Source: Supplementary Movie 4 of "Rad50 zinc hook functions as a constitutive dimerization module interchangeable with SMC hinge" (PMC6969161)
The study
The authors use high-speed atomic force microscopy (AFM) to film purified DNA-repair complexes in buffer. A complex has two Mre11 and two Rad50 molecules. The Rad50 heads and Mre11 form a large globular domain; each Rad50 has a coiled-coil arm about 50 nm long, with a zinc-binding CXXC motif, the "hook", at its far tip. Two Rad50 molecules can pair at the head and at the hook.

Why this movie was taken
It is a control for telling the globular domain from the hook in AFM images. The protein is the human mutant Mre11/Rad50 CC/GG, in which the two conserved hook cysteines are replaced by glycine. It is imaged on mica, without ATP. There are no fluorescent markers; the colour scale shows height. Single panel, 200 ms per frame, printed clock 0 to 24 s, scale bar 25 nm (field about 100 nm wide).

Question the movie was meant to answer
What shape does the complex take when the hook is mutated, and how do its arms move over time?

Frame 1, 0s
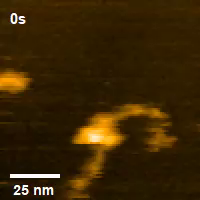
The complex is open: its two Rad50 arms leave a shared globular domain separately, and their visible far parts do not meet. The tallest mass is the globular domain, where the two Rad50 ATPase heads pack with the Mre11 nuclease dimer; the lower, thinner strands are the coiled coils. One arm arches away and bends back through roughly 40 nm, close to a full coiled coil, ending in a ragged, low patch that is probably its mutated apex. The other runs the opposite way and leaves the field after about 30 nm, so its tip cannot be judged. The strong curve shows that the coiled coil is flexible rather than a stiff rod.

In cells, this complex binds broken DNA ends, tethers and processes them, and activates ATM signalling; ATP binding and hydrolysis by Rad50 switch its heads between states. In the wild type, the hooks of two Rad50s can pair by jointly holding a zinc ion through their CXXC cysteines. CC/GG removes those ligands, so hook pairing should fail while the heads stay joined through Mre11. The movie tests whether the arms remain apart, and how they move without ATP, driven by thermal motion and restrained by mica. The mass at the field's edge is cut off and cannot be identified.

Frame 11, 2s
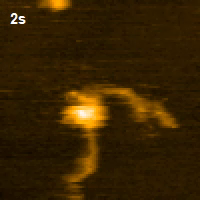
The complex keeps its heads together while one Rad50 arm folds back and then reopens. From about 0.2 to 1.6 s a second low strand appears on the globular domain, beneath the arch. It is most likely the arm's distal half curled back beside its own head, although a mobile Mre11 segment could look similar. The arm is most compact near 1 s, reaching only about 28 nm from the heads. By 2 s the lower strand is gone and the arm extends to roughly 45 nm, near full coiled-coil length, with a side spur that may be a kink or movement during the scan.

Folding and release within two seconds, without ATP, fits thermal bending of a flexible coiled coil with weak contacts to mica or the heads. The opposite arm mainly changes its curvature. At 1.2 s the low strand lies against its base, close to the heads, but it is clear again at 1.4 s and is nowhere near the other arm's tip, so this is a passing touch rather than hook pairing. The complex's late shift is probably partly drift, since the neighbouring mass moves in the same direction.

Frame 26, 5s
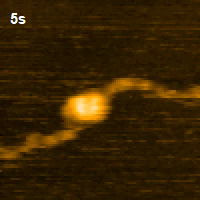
The complex spreads into an extended, wide-open form, with its two Rad50 arms reaching away from opposite sides of the joined heads. The arched arm swings outward and straightens to about 45 nm beyond the heads by 3.6 s, ending in a broader patch that is probably its mutated apex. Between 2.2 and 4.4 s its trace often thins or breaks part-way, about 30–40 nm from the centre of the heads, while the parts on either side stay clear; this stretch probably flexes too fast to be recorded. The other arm's tip, unseen earlier, comes into view from about 2.2 s, nearly 40 nm from the heads. That arm then crumples and its far end breaks into fragments, probably because it moves faster than the scan, before extending again by 4.4 s. At 5 s both arms reach the field's edges, placing their ends roughly 100 nm apart.

With no hook bond to constrain them, the coiled coils appear to bend and swivel independently by thermal motion, between transient contacts with mica. The globular domain shows two lobes around 4 s, then a rounder outline, perhaps as the two Rad50 heads and Mre11 shift or turn. It never splits, so the head end, probably through the Mre11 dimer, holds the complex together.

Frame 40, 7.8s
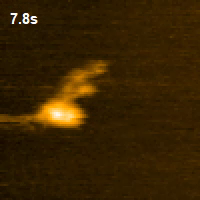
The extended Rad50 arm doubles back on itself and stays folded, while the heads remain joined. It still arches away at full reach at 5.4 s, hooks over by 5.8 s, and by 6 s a hairpin bend about 35 nm from the heads brings its distal part back toward them. At 6.2 s the strand closes into a small ring against the heads, about 40 nm of visible strand and so within one coiled coil; this is probably the earlier fold recurring in the same arm, with the mutated apex reaching its own heads. From 6.4 s the bend is no longer traced clearly, leaving a mobile Mre11 segment or separated coiled-coil helices possible. The fold lasts to 7.8 s, perhaps stabilised by weak contacts.

The opposite arm keeps flexing: its outer part breaks up, appears double at 7.4 s, then is single again, through fast motion or brief folding. The globular domain elongates into two lobes at 6 s and recompacts, suggesting loosely coupled heads. Between 7.6 and 7.8 s heads and folded arm shift together by 20 nm, which could be sliding or a scan offset. Nowhere do the visible parts of the two arms meet.

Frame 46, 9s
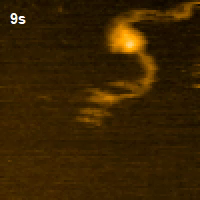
A second CC/GG complex replaces the first in view, and it shows the same open form: one globular domain with a separate Rad50 arm leaving each side. Both complexes share the field at 8.4 s and move the same way by about 12 nm per frame, so the field is being shifted. The 20 nm displacement between 7.6 and 7.8 s was probably also a field shift rather than sliding. The first complex leaves with its heads joined and its arm apparently still folded, meaning that fold lasted over 2 s.

In the new complex, one arm curves back beneath the heads, traceable for about 55 nm, close to a full coiled coil. It is sharply kinked some 15 nm from the heads at 8.8 s, then smoothly bowed at 9 s, so the coiled coil bends within one frame. Its distal part breaks into streaks while the part near the heads stays continuous, as expected if the unpaired hook end moves most. The other arm leaves the field, so its tip is unseen, but the visible parts never meet. A second open complex suggests that this shape is not peculiar to one molecule.

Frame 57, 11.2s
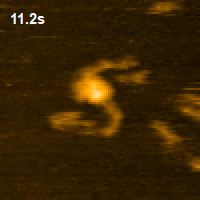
Both Rad50 arms of the second complex go from extended to folded, each doubling back on itself rather than pairing with its partner. The arm beneath the heads straightens by 9.8 s, kinks at 10 s, then by 10.8 s turns sharply about 25 nm out, bringing its distal part back beside the heads. By 11.2 s it has swung away again and ends in a small loop, so this contact was brief.

The other arm reaches far out at 10.4 s; the roughly 60 nm strand exceeds one coiled coil, so its far end may belong to a neighbour. By 11.2 s two parallel strands, together about 40–45 nm, suggest a hairpin, although the turn is not resolved. Similar folding in two complexes points to intrinsically flexible sites in the coiled coil, bent thermally. The globular domain stays compact, its highest point beside the lower arm's base, so arm motion need not rearrange the heads.

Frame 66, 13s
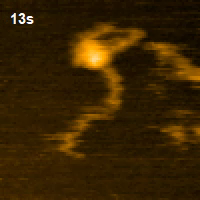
One Rad50 arm now folds into a closed loop against its own heads, while the other stays free. The earlier suspected hairpin is supported, because at 11.6 s its turn is resolved: the arm leaves the heads, bends after about 30 nm and returns, tracing roughly 50 nm in all, one coiled-coil length. The mutated apex is therefore probably touching the globular domain. A ring made by two hook-joined arms would need about twice that contour.

The returning strand vanishes at 11.8 s, is back by 12 s, tightens at 12.4 s, looks ragged at 12.8 s and forms a narrow loop at 13 s. This suggests weak, reversible contact along a favoured bend.

The other arm crumples beneath the heads at 11.6 s, keeps flexing, then extends at 13 s. Its traced length of more than 55 nm is probably exaggerated by the field shift that moved neighbours too. The arms thus fold independently without ATP, and the heads stay compact throughout.

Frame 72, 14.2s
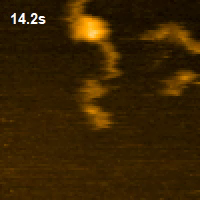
The folded Rad50 arm lets go of its heads and swings outward, so the loop was a reversible self-contact. Its returning strand is still ragged beside the heads at 13.2 s but gone by 13.4 s. At 13.6 s a strand that is probably the same arm reaches well away from the globular domain; by 14.2 s the arm heads out of the field, so its tip can no longer be followed. The fold had lasted roughly 2 s, similar to the first complex's.

The other arm pivots partway along. Extended at 13.2 s, it zigzags at 13.4 s, and from 13.8 s its trace is interrupted or offset about 20–25 nm from the heads, near its earlier kinks. The inner part stays smoothly bowed while the outer part swings, suggesting a flexible site there. The segments keep moving as one arm, so the gap is probably motion faster than the scan, not breakage. The heads stay compact; their displacement matches the neighbours' and is a field shift.

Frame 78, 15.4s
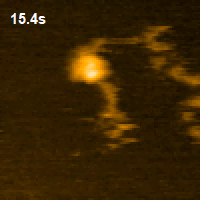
The lower Rad50 arm keeps pivoting about 20–25 nm from the heads. Its interrupted trace is continuous again at 14.4 s, so the earlier gap was not breakage. The arm shortens at 14.6 s, then at 14.8 s its outer part turns toward a neighbouring molecule's strand. They come close or briefly touch but are clearly apart by 15 s, so the mutated hook formed no lasting link. At 15.2 s the outer segment points the other way from a sharp bend, then smears into streaks by 15.4 s while the inner part stays smooth, probably a flexible site in the coiled coil.

The other arm is traced again as the field shifts, carrying heads and neighbours together. It arches over the heads at 15 s, possibly grazing them, and at 15.2 s spans about 45 nm with its probable apex hanging free. By 15.4 s it reaches outward, and its ragged end cannot be separated confidently from the neighbour. The two arms still never visibly pair, and the heads remain compact.

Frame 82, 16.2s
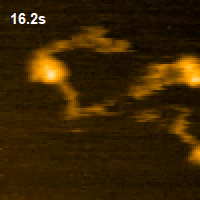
The complex stays open while its two Rad50 arms flex independently, without ATP. At 15.6 s the upper arm ends freely in a thicker patch, probably its mutated apex, clear of the neighbour's strand. It buckles into an S-shape near the heads at 15.8 s and spreads into a smooth arc of roughly 50 nm, about one coiled coil, by 16 s. At 16.2 s its outer part looks doubled or forked, through renewed folding or motion during the scan.

The lower arm again hinges about 20–25 nm from the heads. Its outer segment is traced sideways from a sharp bend at 15.8, 16 and 16.2 s, the longest run yet at this site, so the kink may be a favoured bend held briefly by mica. The trace beyond 70 nm at 16 s probably includes a neighbour's strand, since it is broken by 16.2 s.

As the field shifts, the neighbouring strands lead to other globular domains, probably further complexes. The tips come close, but no lasting link forms between them.

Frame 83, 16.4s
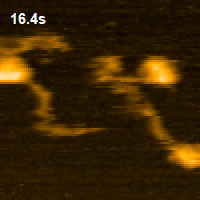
The lower Rad50 arm keeps its bend, but its outer segment settles into a smooth, continuous curve. The trace runs about 22 nm out from the heads to the corner and about 30 nm beyond it, roughly one coiled coil in all. Its tapered end is probably the mutated apex, and it hangs free of any partner. The corner has now lasted four frames, supporting a flexible site in the coiled coil held briefly by mica. The upper arm reaches about 12 nm less far than before, after allowing for the field shift, so it is probably flexing back; a second strand near its base could be a fold, but the field edge cuts it off.

The lower neighbouring complex straightens its kinked arm toward the other neighbour, whose arm now looks crumpled. The ends lie very close and ragged, so contact is possible but one frame cannot show a link. The neighbouring globular domains shift similarly, so the complex's roughly 17 nm displacement is again field movement.

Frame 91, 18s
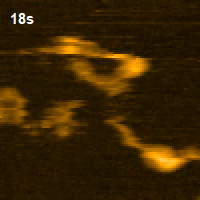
The neighbouring complex folds an arm into a loop against its heads, as the first two complexes did, so self-folding recurs in CC/GG. The loop is already outlined at 16.8 s, ragged at 17 s, a clear ring at 17.2 s and narrower at 17.4 s; by 17.8 s it gapes open. Its visible strand is roughly 40 nm, within one coiled coil, favouring one arm touching its own heads over two hook-joined arms.

The lower neighbour's arm is clearly separate from that ring at 17.2 and 17.4 s, touches or nearly touches it at 17.8 s, and is apart again at 18 s. The possible contact at 16.4 s therefore made no lasting link. The original complex's lower arm keeps its corner until 17.8 s while its outer segment flails. At 17.4 s its inner part looks locally twice as broad, perhaps because the folded upper arm lies on it for that one frame. By 17.8 s the upper arm extends until its tip almost meets the neighbour's loop.

At 18 s two partial head masses appear about 30 nm apart, joined by a straight streak. They lie on opposite sides of one scan line, and together cover about 133 nm², close to the single domain's 143 nm² just before. The neighbour's heads were therefore most likely caught twice as they moved within one scan, not pulled apart. The original complex's heads leave the field's edge in the same frame without a field shift, so they moved too, and a contribution from them cannot be excluded.

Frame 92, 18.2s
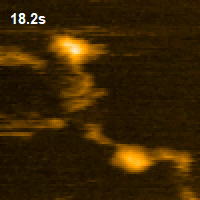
The neighbouring complex shows one compact globular domain again. Allowing for the field shift of about 15 nm, shown by the lower complex's heads, the domain lies roughly midway between the two partial masses of the frame before, and its footprint of about 145 nm² matches the single domain seen at 17.8 s. This is what one set of heads would look like after moving during the previous scan; heads that briefly came apart on a tether and rejoined would look similar but are less likely.

The triangular outline beneath it has also gone, leaving one ragged arm hanging from the heads for at least 25 nm. Its jagged edges suggest a free coiled coil flailing faster than the scan.

The lower complex's heads stay compact. Its outward arm, now in view, turns sharply about 25–30 nm from the heads, near the bend seen in other arms, and its distal part is broken up. Its other arm looks shorter, probably flexing back, and stays separated from the nearby strands, so no link has formed.

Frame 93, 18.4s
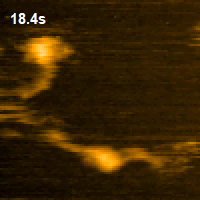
The neighbouring complex keeps its heads joined while its hanging Rad50 arm calms from ragged to smooth. That arm now curves continuously for about 25 nm and then bends sharply toward the field edge. Its outer part, where traced, does not return to the heads, so the coiled coil has probably settled briefly on mica. The globular domain stays single for a second frame, so any separation at 18 s did not last. A side protrusion also persists and could be the second arm's base or part of Mre11.

The lower complex's outward arm pivots about 27 nm from its heads. Its inner part keeps the same arch, but the outer segment, which turned back beyond the corner before, now smears outward in broken streaks, strengthening the case for a flexible site there. Its other arm re-extends from about 28 to 34 nm, ending close to ragged strands near the neighbour. Contact is possible, but a gap remains and no link is resolved. Both sets of heads move 13–15 nm together, which is field shift.

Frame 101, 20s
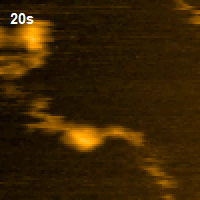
The lower complex's outward Rad50 arm swings its outer half around a fixed bend, giving the clearest evidence so far for a hinge in the coiled coil. The inner half keeps nearly the same arch out to about 27 nm from the heads. The outer half points up and away at 18.6 s, ending in a thicker patch that is probably the mutated apex, and lies nearly straight at 19.2 s. It folds back beneath the arm at 19.4 and 19.8 s, then swings outward by 20 s. The folded end stays visibly short of the heads, so this fold needs no head contact; thermal motion probably drives it while mica holds the inner half.

The same complex's other arm lengthens, kinks at 19.4 s, then crumples to a forked, ragged trace by 20 s, without a resolved link to the neighbour. In that neighbour, a second strand leaves the heads from 19 s, roughly parallel to the curved arm. These are probably its two arms, but the field edge hides whether they meet. Both globular domains remain single.

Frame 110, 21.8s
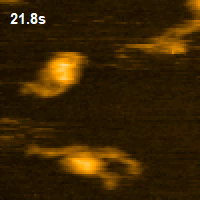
The lower complex folds its outward Rad50 arm onto its own heads. The arm is still extended at 20.2 s, but its outer half hangs beneath the usual hinge by 20.4 s and closes a ring at 20.6 s. The visible strand of the ring is about 45 nm long, so it is most likely one arm. The returning strand fragments at 21.2 s and is traced again at 21.6 s. At 21.8 s it is faint near the turn, and a stub projects from the heads, perhaps the mutated apex or part of Mre11. The same hinge thus allows both free folds and weak head contact. The opposite arm nears the neighbour at 20.8 s, then separates without a link.

The neighbour's second strand is no longer seen at 20.2 s, although that side of its heads is then inside the field, leaving one thick arm. Its heads swing around this arm between 20.8 and 21.6 s, while the arm's visible end barely moves. The lower heads shift only a few nanometres, so this is real motion, probably with the end held by mica. The thick, roughly 25–30 nm arm may be folded or two overlapping arms, leaving the earlier two-arm reading uncertain.

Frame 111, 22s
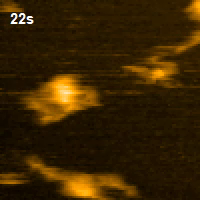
The neighbouring complex draws into a compact form, with its visible strands packed within about 20 nm of joined heads. The thick arm seen earlier now shows two edges around a lower centre, suggesting a tightly folded coiled coil. On the opposite side, a low lobe reaches about 15 nm from the heads. It could be the second arm curled against its base or part of Mre11; if it is the second arm, the two arms fold separately and the overlapping-arm reading weakens.

The lower complex probably keeps its folded arm: the turn stays about 25 nm from the heads around a low centre, but the field edge cuts off the returning strand. Its other arm pivots toward the neighbour, its tip rising roughly 8 nm relative to its own heads, yet a clear gap remains. Both sets of heads move 11–12 nm together, which is field shift.

Near another probable complex at the field's edge, an arm ends in a forked, knotted patch, perhaps a crumpled distal coiled coil.

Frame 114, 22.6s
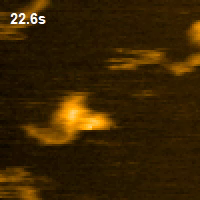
The neighbouring complex keeps one Rad50 arm settled while a taller structure comes and goes on the other side of its heads. By 22.2 s the low lobe has become a zigzag extension reaching roughly 35 nm. It stands higher than the settled arm or the extended coiled coil nearby, so it could be the second arm folded double, but a separate globular particle smeared during the scan fits as well. It is gone at 22.4 s, when no second arm is traced and the heads keep about their earlier footprint, near 145 nm². By 22.6 s a mass as tall as the heads sits about 10 nm from them, ending abruptly along a scan line, so it moved mid-scan. A recoiled arm would have to stack to reach this height; a shifted Mre11 or Rad50 head, or a separate mobile particle, is easier to reconcile with it.

The opposite arm holds a smooth crescent with a free outer end, probably resting on mica.

The complex at the field's edge unpacks its arm's knotted patch into a longer, kinked strand with a ragged end, supporting a crumpled distal coiled coil. It comes within about 10 nm of the neighbour's arm at 22.2 s without linking. The lower complex's heads leave view with the field shift.

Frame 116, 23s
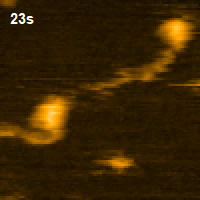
The neighbouring complex keeps a large head mass while the tall body beside it jumps away. That body leaves the heads by 22.8 s and appears about 30 nm off, then about 40 nm off, lower and ragged, by 23 s. The heads follow the field shift but the body does not, so it is moving. The heads left behind keep a footprint of about 140–160 nm², as before, so they have not visibly lost a subunit. A separate mobile particle therefore fits best, although a detached or tethered Mre11 or Rad50 head cannot be excluded: no strand joins the body to the heads, but its distance still allows an untraced coiled coil. The smooth arm stays attached and runs out of view; the second arm is not resolved.

The complex entering view extends its forked arm to roughly 50–60 nm, about one coiled coil, with a bend about 25 nm from its single compact heads, resembling the hinge seen elsewhere. Its faint tip nears the neighbour's heads, but no link is resolved.

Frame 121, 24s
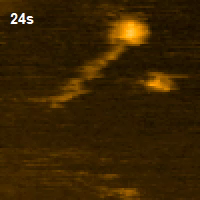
The last complex keeps one Rad50 arm open while that arm flexes, then straightens. At 23.2 s its trace is offset about 25 nm from the heads, near the recurring hinge; by 24 s it runs nearly straight for about 45 nm, plus a faint tip. The heads stay compact and almost still after 23.4 s, when the field shift stops, so these later changes are real thermal bending.

A low, flickering patch persists about 30 nm from the heads. With a stub pointing toward it at 23.6 s, it could be the second arm's mutated apex held on mica, its middle moving too fast to trace; an unrelated particle also fits.

The neighbouring complex is gone by 23.6 s, sooner than field shift explains, probably through sliding or detachment. The tall body stays without it, and by 23.8 s it is compact, about as broad as the last complex's heads and taller. It then largely disappears by 24 s, leaving low streaks nearby. An independent particle, perhaps a globular domain whose arms are not resolved, fits better than a piece of the neighbour. No lasting hook link is resolved.

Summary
In the CC/GG complex, a compact globular domain of Rad50 heads and Mre11 holds two flexible coiled-coil arms that stay unpaired at their mutated hooks. At 0 s the first complex is open, and by 5 s its arms span about 100 nm. One arm folds back beside the heads at 0.2–1.6 s and again from 6 s for over 2 s, closing a ring at 6.2 s. A second complex, in view from 8.4 s, behaves alike: one arm loops onto its own heads at 11.6–13.2 s, releases at 13.4 s and extends again. Its other arm pivots repeatedly 20–25 nm out. Neighbouring complexes form similar loops at 16.8–17.4 s and 20.6 s, and a hinge swings an arm's outer half at 18.6–20 s. The last complex shows one clear arm, nearly straight at 24 s. Without ATP, thermal motion probably drives this bending, while mica and weak self-contacts briefly hold some shapes. Much whole-complex displacement was field shift, and brief touches between arms formed no lasting links.

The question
The movie answers the shape clearly: CC/GG forms an open complex, with joined heads and two arms that leave separately, so the tall mass is the globular domain and not the hook. The best evidence is at 3.6–5, 11.2, 15.6–16.4 and 18.6–20 s. The arms bend, kink, fold back and re-extend independently within 0.2 s to about 2 s (11.6–13.6 and 18.6–21.8 s). The paper's Supplementary Movies 5 and 6, described as ring-shaped human Mre11/Rad50 without ATP and filmed at the same 200 ms per frame, make the comparison: there two arms leave one globular domain and meet again at their far ends in most sampled frames over about 20 and 40 s, with only brief breaks in the trace. This supports loss of the hook as the cause of opening. However, tips often leave view or move faster than the scan, mica restrains motion, and only a few molecules of each kind appear.

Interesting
1. Several arms bend about 20–30 nm from the heads (13.8–16.4 and 18.4–20 s), suggesting a flexible site in the mid coiled coil; the first complex's arm is often poorly traced slightly farther out (2.2–4.4 s). In Supplementary Movie 6 the paired arms also turn sharply about 30 nm out at 7.2 s, so such a bend need not depend on the mutation. Moderately sure; mica may favour the corner. Map curvature along many arms, then stiffen or delete the candidate segment.

2. Single arms loop back toward their own heads, sometimes for about 2 s (6.2, 11.6–13.2, 17.2–17.4 and 20.6 s). Since hook cysteines are absent, the apex may touch the heads through other weak contacts. In yeast condensin, a related coiled-coil dimer, high-speed AFM without ATP also shows heads touching the far end of the arms (PMC4785793). Fairly sure of the folding, less sure of the contact. Compare dwell times with wild type, at different salt concentrations and with ATP, and seek head–apex crosslinks or FRET in solution.

3. Globular domains differ in size: about 200 nm² in the first complex, 130–150 nm² in the second and its neighbour, and about 100–110 nm² in the lower and last complexes, including unlike ones side by side at 16.6–17 s. Different orientations on mica, or different Mre11 content, could explain this; so could two Rad50 heads packing more or less tightly, since the first domain sometimes looks two-lobed (4 and 6 s). Low confidence in the cause, because tip shape also affects footprint. Measure volumes of many complexes and compare with Mre11-dimer mutants and ATP analogues. The two masses at 18 s are not good evidence for separating heads, because they meet at one scan line and together match a single domain.

